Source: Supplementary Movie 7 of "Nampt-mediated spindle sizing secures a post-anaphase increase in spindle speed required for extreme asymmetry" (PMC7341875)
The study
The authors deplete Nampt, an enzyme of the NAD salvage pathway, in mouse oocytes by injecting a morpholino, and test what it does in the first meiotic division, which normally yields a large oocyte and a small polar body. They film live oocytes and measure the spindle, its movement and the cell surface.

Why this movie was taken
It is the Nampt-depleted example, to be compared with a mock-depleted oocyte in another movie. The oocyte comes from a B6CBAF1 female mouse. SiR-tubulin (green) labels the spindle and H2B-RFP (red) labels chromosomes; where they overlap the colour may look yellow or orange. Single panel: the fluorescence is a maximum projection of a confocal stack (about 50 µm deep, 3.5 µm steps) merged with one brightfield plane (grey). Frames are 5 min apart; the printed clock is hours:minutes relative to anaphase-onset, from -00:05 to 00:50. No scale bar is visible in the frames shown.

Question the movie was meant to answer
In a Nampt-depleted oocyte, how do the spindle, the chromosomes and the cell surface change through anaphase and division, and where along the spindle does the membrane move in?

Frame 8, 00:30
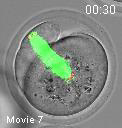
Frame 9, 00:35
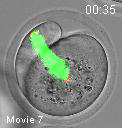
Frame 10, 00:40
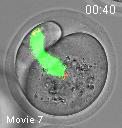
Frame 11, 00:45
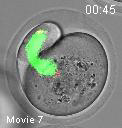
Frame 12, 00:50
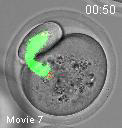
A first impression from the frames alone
The one-sided furrow pushes the spindle middle across the neck, and the far notch opens once it arrives. Seen: from 00:35 the near furrow tip presses into the flank of the SiR-tubulin array, and the bend is displaced toward the opposite side. At 00:45 the convex side of the bend abuts the far internal boundary, and at 00:50 an open notch appears there. Established: central-spindle centralspindlin/Ect2 activates RhoA at nearby cortex, and this weakens with distance. Inference: the near furrow may carry a deep midzone to the far cortex mechanically and so complete a ring that began one-sided. This would be a backup route for closing a furrow around a spindle that migrated poorly. An alternative is that the ring was already complete and the notch was only hidden by overlapping lobe.

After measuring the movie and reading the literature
Far furrow starts before the spindle arrives
In two of two filmed Nampt-depleted mouse eggs where it could be checked, a shallow fold was already present on the far side of the division furrow before the spindle bent towards it, so the spindle's arrival is unlikely to be what starts that side.

What could not be tested comes first: there is no RhoA, myosin or membrane marker and no perturbation, so cause is untested, and two Nampt-depleted oocytes are the whole sample for the timing question.

A dividing mouse oocyte normally closes a ring around the spindle at the base of a small protrusion. In this Nampt-depleted oocyte the furrow looks one-sided. The first reader proposed that the near furrow carries the spindle middle to the far cortex, whose furrow opens because the spindle has arrived.

The movement is real. From 00:35 to 00:50 the spindle goes from nearly straight to a V (solidity 0.96 at 00:30 to 0.73; bow 2 to 12-13 px), with the vertex at the advancing near furrow tip. But bending alone is not special: both mock-depleted division movies bend late too, more weakly (bow/length 0.13-0.17 against 0.28).

The proposed order fails in 2 of 2 oocytes. In Movie 7, kinks appear on the far surface at 00:20 and a continuous fold at 00:25: 10 of 12 rows exceed the contrast threshold, against 0-1 in frames 1-5. The spindle is then straight and about 15 px away along row 64. The fold stays almost still (x=33, 31, 32, 32, 29) while the spindle comes to it. The 00:50 notch is probably this older boundary, exposed as the polar-body lobe rounds up. Two cautions: brightfield is one plane, so the fold might be partly a lobe rim, and the mirrored control sector is noisy because of granules. Movie 5, in better profile, shows the far surface indented at 00:15 and notched at 00:20, with bending from 00:25.

The far side does lag the near side, so a weaker signal at greater distance remains possible, as does a late boost from spindle arrival. Neither is needed: a ring ingressing to unequal depth around a long, off-centre spindle would close near the far cortex and displace the spindle on the way.

The paper prints this oocyte as Fig. 5g, marks the far side only at 00:50, and calls the ingression unilateral; I found no mention of the early far fold or the bend. Supplementary Fig. 5 shows cortical actin only before anaphase. The nearest precedent I opened is meiosis II, where a RhoA hemi-ring pushes the spindle middle inward and later closes round it (PMC8448345). What remains is a small correction for these two example movies: 'unilateral' here means unequal. I extend it to no wider group.

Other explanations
1) The first reader's relay: displaced midzone initiates the far furrow. For: arrival (00:45) and visible notch (00:50) are adjacent frames. Against: far fold precedes bending in 2 of 2. As initiation about 0.05; as a late boost about 0.12.
2) The dark fold is only the rim of an out-of-plane lobe, with no true far ingression until late. For: single plane; the outer edge of the crescent stays near the original outline until 00:45. Against: the fold meets a surface corner, lines up with the near tip and becomes the notch; Movie 5 shows a true profile notch early. About 0.15 for Movie 7.
3) Bending from spindle mechanics or movement of the polar-body half, not furrow pushing. For: mock-depleted spindles also bend late, bow/length up to 0.15-0.17 (Movie 4) and 0.13-0.14 (Movie 6), with two-sided furrows (some masks fragment). Against: in Movie 7 the vertex follows the near tip and bow/length is larger (0.28). About 0.2 as the main cause.
4) Drift or saturation: cannot make a 12 px bow in a still cell outline. Below 0.03.

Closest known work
Nearest: PMC8448345 (opened), mouse meiosis II: a RhoA hemi-ring ingresses at the central spindle, pushes the spindle midpoint inward (modelled), stays open until rotation ends, then closes round the central spindle. Same: one-sided ingression moving the spindle middle, late closure. Different: MII, spindle parallel to the cortex, rotation, no Nampt loss. Left as new: only the unreported order in two MI example movies, a far fold already present before the bend.
PMC7341875 (source, opened): unilateral deep furrow in Nampt-depleted MI.
PMC6168559 (opened): normal MI, furrow at the protrusion base midway along the spindle; no bend in passages read.
PMC5715026 (opened): IFT88 loss gives asymmetric furrowing and RhoA in kidney cells; no relay in passages read.
PMC5177604 (opened): local ECT2 gives unilateral furrows in human cells, which did not complete cytokinesis.
PMC12013513, PMC7349700 (abstracts only): unilateral furrowing in C. elegans; Dictyostelium unilateral furrows joining into rings.

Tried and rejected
My first draft said the bend was absent from mock-depleted movies; measuring it showed weaker late bends in both, so that claim is withdrawn. The far fold's lead over the notch was also corrected to 25-30 min. Outer-edge radius in the main movie picked up the zona, unused for Movie 7. The near-tip finder is valid only from frame 7 (earlier hits are granules). The step-contrast detector had a noisy control; a row-based rerun improved the far side but its mirrored control is still raised by granules. Movie 5 masks fail in frames 8-9 (threshold 30) and earlier at threshold 60.

